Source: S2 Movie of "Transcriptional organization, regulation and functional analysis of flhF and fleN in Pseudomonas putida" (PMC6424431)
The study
The authors delete flhF, fleN or both in the soil bacterium Pseudomonas putida, which normally carries a tuft of flagella at one cell pole, and examine flagella, motility, surface attachment, biofilm growth and gene regulation. In other bacteria, FlhF is a GTPase linked to where flagella are placed, and FleN is an ATPase linked to how many are made.

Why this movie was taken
It is one of four movies (wild type, ΔflhF, ΔfleN and the double mutant) used to compare how individual cells move near a surface. This one shows the ΔflhF strain (MRB69, a complete unmarked deletion in strain KT2442). It is a single field filmed by light microscopy with no fluorescent marker; cells appear as small bright bodies on a grey background, with black bars at the sides. The exact optics, frame interval, total duration and scale are not stated for this movie, and no clock or scale bar is visible in the first and last frames.

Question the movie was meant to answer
Do cells lacking FlhF move near the surface, and if so, what are their paths, speed, turns, stops and body orientation like?

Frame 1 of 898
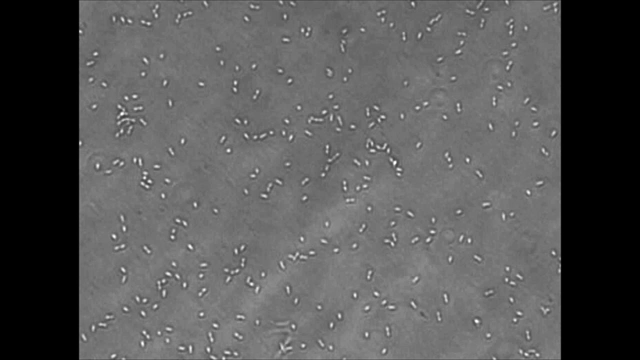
Pseudomonas putida normally swims with a tuft of flagella at one pole: ion-driven motors in the envelope spin helical filaments that push or pull the rod, and changes in rotation turn it. In other polar flagellates, the GTPase FlhF marks the pole and helps the first basal-body parts assemble there, while FleN limits flagellar number. These cells lack FlhF but presumably still have FleN, so the movie asks what is left of motility: none if flagella are no longer built, or perhaps slower, less directed paths if a few still form, possibly away from the pole.

Here a few hundred ΔflhF cells lie near the surface, mostly single short rods pointing in every direction, so neither flow nor crowding has aligned them. Several are paired end to end or pinched at the middle, as expected of dividing cells, which suggests a growing culture. Small chains and one loose cluster may be daughters that stayed together or cells that stuck to one another. The rounder bodies are probably rods tilted or standing on end, and the few faint rings are probably cells out of focus above or below this layer. The flagella are too thin to see here, and one frame cannot separate attached, drifting and swimming cells; only displacement over time can.

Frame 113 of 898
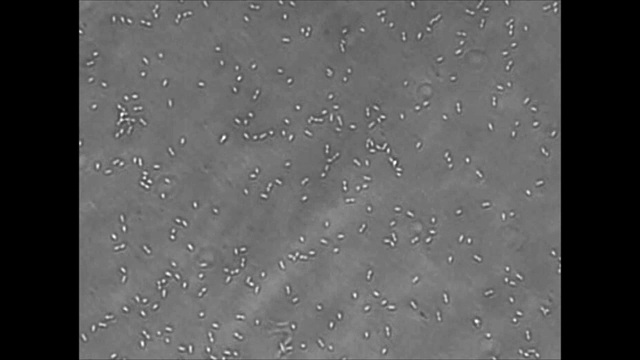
A few ΔflhF cells already swim, while nearly all rods, chains and the loose cluster keep their positions and orientations and are probably held by surface adhesion. Lack of propulsion alone would leave free cells jiggling and drifting by Brownian motion.

Near the centre, one cell travels at once from frame 1 in a tight loop past two neighbours, covering about a quarter of a body length per frame, and stops by about frame 30; it then stays put. At one corner of the field, an in-focus cell curves in and out between frames 33 and 41. From about frame 79, a blurred cell enters from the lower edge and runs more than ten body lengths, at roughly 0.4 body length per frame. Another defocused cell appears left of centre by frame 89, turns, and sharpens toward the surface, reaching a stationary rod by frame 113. These directed paths fit flagellar propulsion, so FlhF is not strictly required for it.

One further cell slides round an attached pair in the first ten frames and resettles beside it. Several out-of-focus cells, seen as rings, shift slowly in roughly the same direction, about fifteen times more slowly than the fast runs, which fits passive drift. Cells in the surface layer do not follow, supporting attachment.

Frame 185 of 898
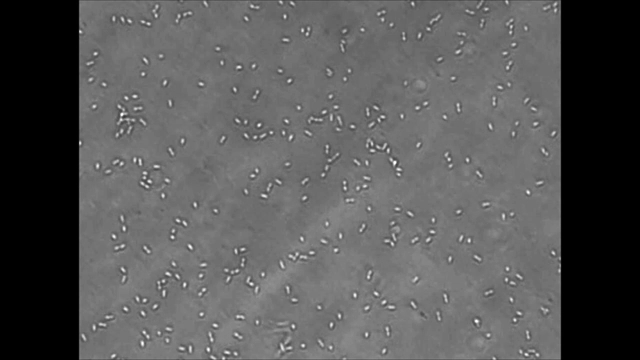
Several ΔflhF cells now swim, so losing FlhF does not abolish motility in every cell. The clearest is the cell that came down onto a stationary rod left of centre: it overlaps the rod at the start, works past it by about frame 121, then leaves along a gently curving path, reaching roughly 0.3 to 0.4 body length per frame. It blurs into a ring as it rises from the surface layer and is lost around frame 161, while the rod stays behind.

The cell that had come up from the lower edge slows and fades out of focus farther down the same side. Two more runs follow near that edge: a faint one heading outward between frames 145 and 165, and another that enters near frame 149 and crosses about ten body lengths upward before fading by frame 180. Both keep about 0.4 body length per frame.

The out-of-focus cells again creep together, many times more slowly and in a different direction, so bulk drift cannot explain these runs. Flagellar propulsion is the likely cause; the flagella's number and position remain unknown. One cell above the long chain near the centre-left resettles a body length or two away. Almost all others hold place and angle, so swimmers are a small minority of this probably adhesion-selected population.

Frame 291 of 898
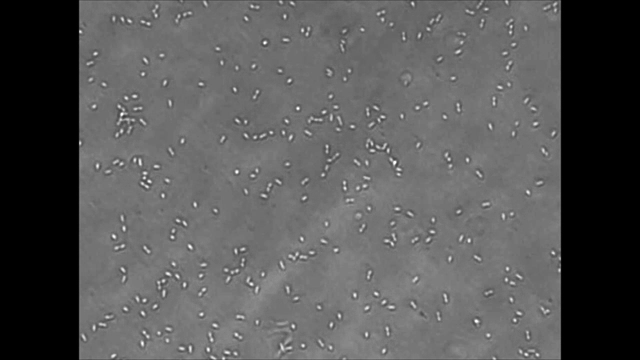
A settled ΔflhF cell leaves the surface and swims, while another fast cell crosses above the attached layer. Near the centre, the cell that had looped in and stopped at the beginning starts to shift after about frame 211, creeps to a fixed pair, blurs upward by frame 267 and then runs off past it at about a quarter of a body length per frame, out of sight by about frame 289. Its long stop was therefore reversible, and its propulsion resumed. Lower in the field, a defocused cell crosses from near the centre to the edge between about frames 211 and 265 at roughly 0.6 body length per frame, the fastest run so far.

Left of centre, the cell above the long chain crosses the chain and creeps on, ending about seven body lengths away. It slips over one of a stationary pair and comes off the other side. Its path departs from the drift, so it may be swimming weakly, though slow near-surface diffusion remains possible until the quicker last steps. In the upper field, a loose cell creeps about four body lengths.

The out-of-focus cells drift mostly one way at unequal rates, as flow varying with height plus diffusion could produce. Nearly all attached cells hold place and angle.

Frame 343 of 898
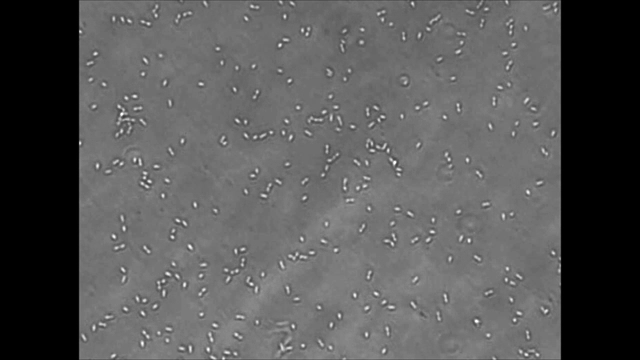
Swimming brings ΔflhF cells into contact with the surface. From about frame 319 a defocused cell enters at the top of the field and runs about seven body lengths toward a short chain, at some 0.3 to 0.4 body length per frame, sharpening as it approaches the surface layer. It heads across the slow drift of the other rings, so flagellar propulsion is the likely cause.

Left of centre, the bright cell that had crossed the long chain turns back toward it and covers about four body lengths in fewer than twenty frames along a smooth curve. It meets a lone rod by frame 303 and then shifts round it. That brief, directed burst contrasts with its earlier creeping and suggests weak or intermittent thrust.

Below the centre, an out-of-focus cell comes down into the surface layer, touches the end of a horizontal pair by frame 308, then slips past it and appears to rest alongside the next rod by frame 343. It covers only four or five body lengths, a pace that diffusion with brief adhesion could give. In the upper field another bright cell moves slowly up to a nearby rod. Nearly all other cells hold position and angle.

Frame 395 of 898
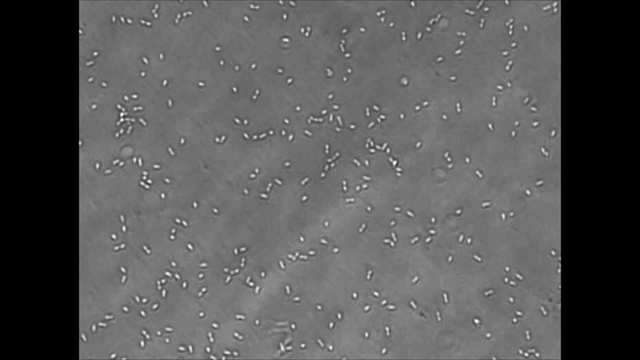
A swimming ΔflhF cell attaches. The cell that had run in from the top of the field slows as it comes into focus and joins the lower end of a short chain by about frame 379. It then changes angle there, as a cell held at one point would; so surface contact can end a run.

Near the centre, the cell that had rested alongside a rod slips off it, moves sideways by about frame 353 to the lower end of the branched group, and slides along it by about a body length, ending against its neighbours. This slow adjustment fits diffusion plus weak adhesion, though slight flagellar thrust cannot be excluded.

Detachment occurs too. Close to one side edge, a cell joined at an angle to a rod swings into line, breaks free between frames 351 and 361 and blurs as it leaves; the rod stays. In the upper field, the bright cell that had reached a rod blurs beside it after about frame 365, so that contact is loosening. The cell at the lone rod left of centre remains beside it, but the two lie differently.

The out-of-focus cells creep mainly one way at unequal rates, as drifting cells would, while almost all attached cells keep their places and angles.

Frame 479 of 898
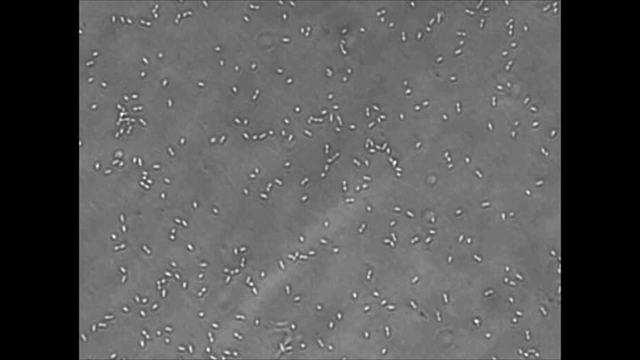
A resting ΔflhF cell breaks away and swims briefly. The cell that had slid against the branched group moves up along it from about frame 397, passes its tip and runs in a curve for about five body lengths by frame 421, reaching a quarter of a body length per frame. It then blurs over a fixed rod and slows to the pace of drift. Such a short run suggests thrust that starts and stops.

Right of centre in the upper field, a defocused cell settles over a small cell already attached there. The ring sharpens by frame 409, the combined outline turns nearly upright by frame 437, and the newcomer then lies end to end with the resident. The two lobes are therefore a contact, not a division.

Left of centre, the loose cell swings round the lone rod through several positions, then slips about a body length away. The recent swimmer at the lower end of the short chain keeps pivoting, as if tethered. Toward the end, a faint defocused cell starts across the lower left too fast for drift. Most other rings drift one way at unequal rates, and some sharpen, probably nearing the surface. Almost all attached cells are unchanged.

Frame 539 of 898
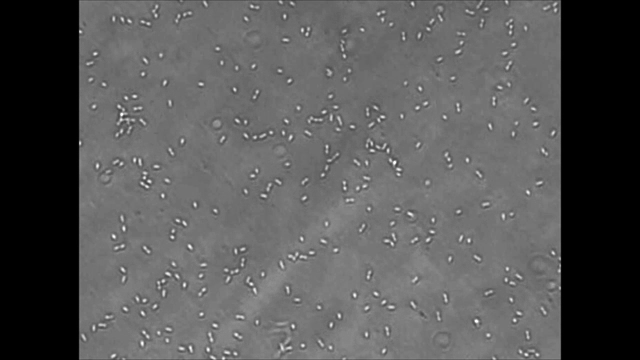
Another fast ΔflhF swimmer crosses while loose cells leave their contacts. From about frame 515 it enters at the top of the field in good focus, runs seven to eight body lengths toward the short chain at roughly 0.3 to 0.4 body length per frame, and blurs as it passes the chain without stopping. In the lower left, the faint defocused cell seen earlier runs out of the field by about frame 507. Both outpace the other rings' drift more than tenfold, so propulsion is likely.

Detachment is also visible: the loose cell that had slipped away from the lone rod left of centre lifts off. It blurs into a ring early in the interval, passes the end of the rod and moves two to three body lengths away while the rod stays fixed. Weak adhesion plus Brownian motion could release it, and its path runs across the general drift.

Right of centre in the upper field, the cell that had settled against a resident pulls away by a body length or two on a curved path while the resident holds still, so the newcomer never adhered firmly. Most out-of-focus cells keep drifting one way; another barely moves sideways but sharpens, probably sinking toward the surface. Almost all attached cells hold position and angle.

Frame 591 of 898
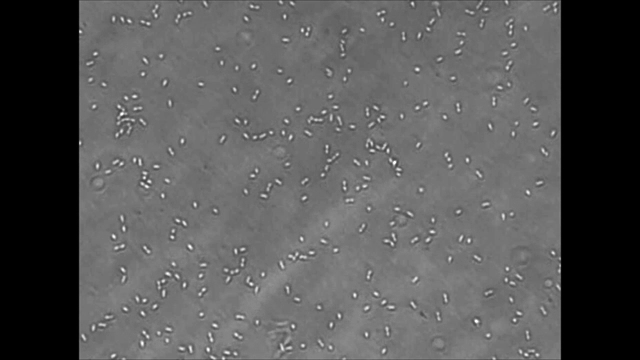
A lifted-off ΔflhF cell starts to swim, showing that one cell can switch from near rest to propulsion. The cell that had left the surface left of centre stays almost still as a ring until about frame 556, then sets off at roughly 0.4 body length per frame. It crosses a fixed rod near frame 574 and is fading from focus by the end, about twelve body lengths from its start. Other defocused cells creep more than ten times more slowly, so drift cannot explain this start. A flagellar motor resuming rotation would fit, but flagella are not visible.

Two other runs overlap it. The cell that had passed the short chain continues as a faint, widening ring until it is lost around frame 560. From about frame 569 a strongly defocused cell enters from the lower edge and heads up and across at a similar speed.

Right of centre in the upper field, the cell that had pulled off the resident keeps moving away, about two body lengths, slowing toward the end, while the resident stays fixed. Weak thrust or diffusion could carry it. Below the branched chain, the sinking cell sharpens further and creeps sideways, probably nearing attachment. Almost all attached cells remain unchanged.

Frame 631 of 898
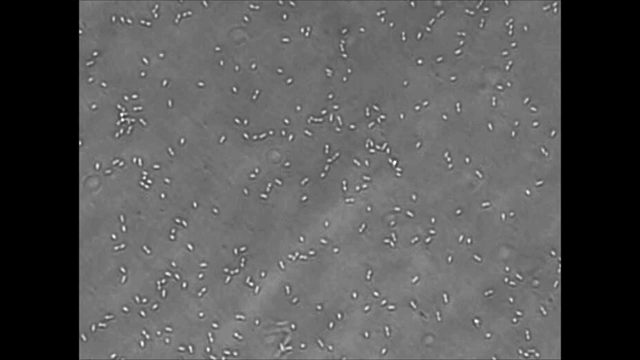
Two ΔflhF runs finish as their cells fade into the fluid, leaving a held majority and a few loose cells. The swimmer from left of centre, now a faint ring, continues past the fixed cells, bends and disappears by about frame 611. The strongly defocused cell from the lower edge keeps its course at about 0.4 body length per frame and fades by about frame 613. After that no fast run is visible.

The cell that sank toward the surface below the branched chain is now sharply focused, yet it creeps on by one to two body lengths. It has reached the surface layer without firm adhesion, so being in focus does not mean being attached. In the upper field, the cell that left the resident ends about a body length farther on.

Near one edge of the field, a rod swings back and forth through several angles while barely leaving its spot, consistent with tethering at one point. The irregular reversals fit Brownian rocking, although weak or intermittent flagellar torque could contribute.

Most other defocused cells drift broadly the same way at unequal rates, which favours flow over swimming. Nearly every attached cell holds position and angle.

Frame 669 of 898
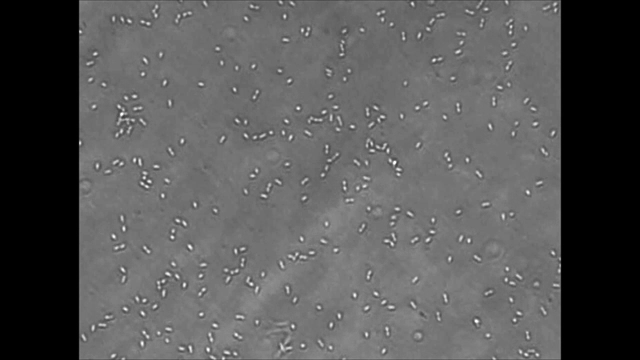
A loose ΔflhF cell makes the longest move here, but its pace is that of a crawl along the surface. Below the branched chain, the focused cell that had sunk there without sticking travels three to four body lengths at under a tenth of a body length per frame, passes over or against a fixed rod around frames 653–663, and ends beside another attached cell. Its path keeps one general direction, slanting across the defocused cells' drift. Weak flagellar thrust would explain that, but drift plus diffusion close to the surface could too, so I would not count it as a swimmer.

In the upper field, the cell that had left the resident closes about two body lengths onto a fixed rod, moving against the drift. Flow therefore cannot have carried it; diffusion or feeble propulsion could.

The rod near the field edge is again turned to new angles in place, supporting tethering. No fast run crosses the field, and almost all other attached cells stay put.

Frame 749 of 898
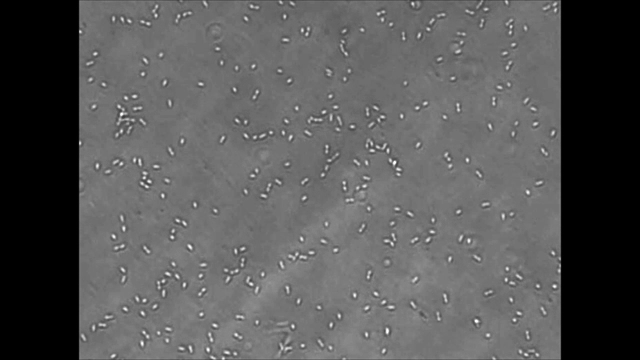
The crawling ΔflhF cell now probably swims, weakly and briefly. The cell that ended beside an attached one below the branched chain works around that neighbour, overlapping it by about frame 682 and emerging on its other side by about 709. It then moves off, crosses the edge of a fixed Y-shaped group by 722, covers another two to three body lengths by 736, then slows and blurs as it leaves the surface layer. At its fastest it makes about a fifth of a body length per frame, half the pace of the fast runs seen earlier. Its path cuts across the other defocused cells' shared drift and speeds up abruptly, so brief flagellar thrust seems likelier than flow.

In the upper field, the cell that had closed onto a fixed rod slides over it, blurs by frame 683 and moves on along the next attached cells as a ring, so that contact was also loose. Nearby, the lower cell of the short chain, the one that had swum in and attached, swings out and back several times while the rest of the chain holds, as if it is anchored at one point. Almost all other attached cells are unchanged.

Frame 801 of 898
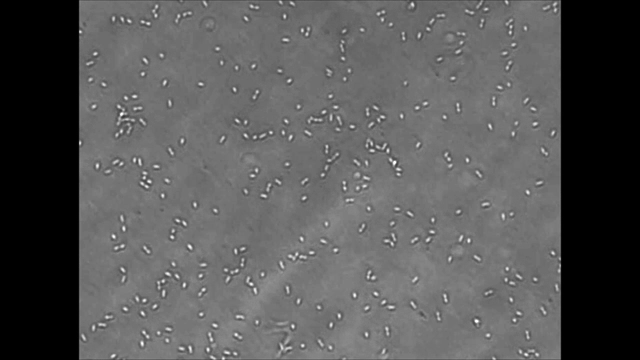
The weak ΔflhF swimmer appears to return to the surface and meet an attached cell. A ring lies just beyond the Y-shaped group where that cell blurred out. It creeps about three body lengths, always in short steps, sharpens as it nears the focal layer, and by frame 801 lies against a fixed pair. The pace is that of the drifting cells, so its thrust was brief; settling plus diffusion would explain the approach. Whether it has adhered is not yet clear.

Other defocused cells share a sideways drift, but those in the upper field veer the opposite way from those lower down, and one near the centre moves mainly across it while sharpening. Uneven flow and diffusion could produce this, so direction alone is weak evidence for swimming. Two rings slide off rods that stay fixed.

At the short chain in the upper field, the lower cell swings out to one side, across to the other and back into line, supporting attachment at one point. No fast run appears, and almost all attached cells are unchanged.

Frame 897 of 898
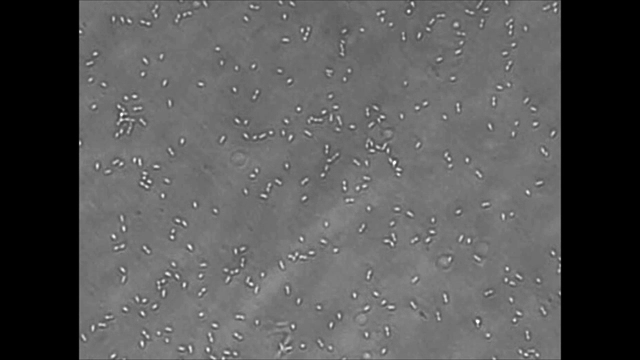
Fast swimming is again plain: three ΔflhF cells run through the field. One crosses the centre from about frame 817 at some 0.4 body length per frame, comes into focus as it threads between attached cells, and slows to a stop in the upper field by the end. A defocused cell enters from one side by frame 833 and keeps a similar speed until lost near 881. At the opposite edge another enters in focus near 847, rounds an attached pair with a sharp turn and leaves by about 880.

The cell that had come to lie against a fixed pair did not adhere. It slips round the pair's end, reaches a lone cell two to three body lengths away by frame 809, stays against it until about 827 and moves to another neighbour by 849, so it hops between contacts. Near the centre, the sharpening cell comes into focus by 817, moves about five body lengths onto the branched chain by 843, and emerges beyond it as a ring from about 853. The other rings mostly creep, as drift would carry them.

Nearly every other attached cell has held place and angle. Motility is therefore clearly retained in some cells, while flagellar number and position, and the attached cells' swimming ability before attachment, remain unseen.

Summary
*Pseudomonas putida* normally swims with a tuft of rotating flagella at one pole, and surface adhesion can hold cells against that thrust. In this ΔflhF field most cells are attached: from frame 1 to 897 nearly all rods, chains and the loose cluster keep place and angle. Against this background about a dozen fast runs cross or start in the field, in clusters (33–180, 211–265, 319–345, 461–613, 817–881), with slower or shorter bursts between them. Swimmers stop, attach and leave again: one loops in and stops by frame 30, then lifts off and runs away around 267–289; one runs in from 319 and attaches to a chain end; one lifts off after 479 and swims from about 556. Other loose cells settle onto, slide over and leave attached neighbours. Most remaining defocused cells creep in a shared direction at unequal rates, as drift and diffusion would produce. Loss of FlhF therefore leaves real propulsion in a minority of the cells seen here.

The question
Yes: some ΔflhF cells swim near the surface. Fast runs reach roughly 0.3 to 0.6 body length per frame, more than ten times the drift; weaker bursts reach about 0.2 to 0.25. Paths are straight to gently curved, with occasional tight loops or sharp turns, and stops occur at attached cells. Fixed rods keep their orientation, while a tethered rod (591–669) and a chain-end cell (379–801) swing. Absolute speeds cannot be given without scale and timing. The wild-type movie also shows about 300 mostly attached cells with a few passing swimmers. The same tracking there found about twice as many runs (35 against 17), with a median top speed about a fifth higher. The attached majority is thus not a mutant trait, and a moderate motility defect is suggested but not proved by one field each. In the ΔfleN and double-mutant movies far more cells move, but imaging and cell density differ. In other work, *P. putida* ΔflhF spread in soft agar about 40%, with flagellar number and position affected (PMC11620751), which fits partial motility. Flagella are invisible here.

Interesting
1. Propulsion is intermittent within single cells: one swimmer stops for nearly 200 frames and then leaves, and another starts from near rest. Motors may pause, or surface contact may hold a cell whose motor still turns. Sure of the runs, unsure of the cause. Test by labelling flagellin while tracking at high frame rate, with a ΔflhF strain also lacking flagellin or stators as control.

2. Adhesion differs between neighbours: a cell settles over a small resident (by 409) and leaves it by 539 while the resident never moves, and others hop between attached cells (801–849). Unequal surface adhesin, such as LapA, known from other *P. putida* work, or different contact areas could explain this. Confident of the behaviour, unsure of the cause. Test by labelling LapA, deleting lapA and measuring detachment under controlled flow.

3. The cell that swam in at 319–345 later pivots at the chain's end, and a rod near the field edge rocks in place. Single-point tethering is likely; because one of these cells had just been swimming, a working motor might drive the pivoting, but Brownian motion would also do. Test by comparing angular movement with stator mutants or after blocking motor power.

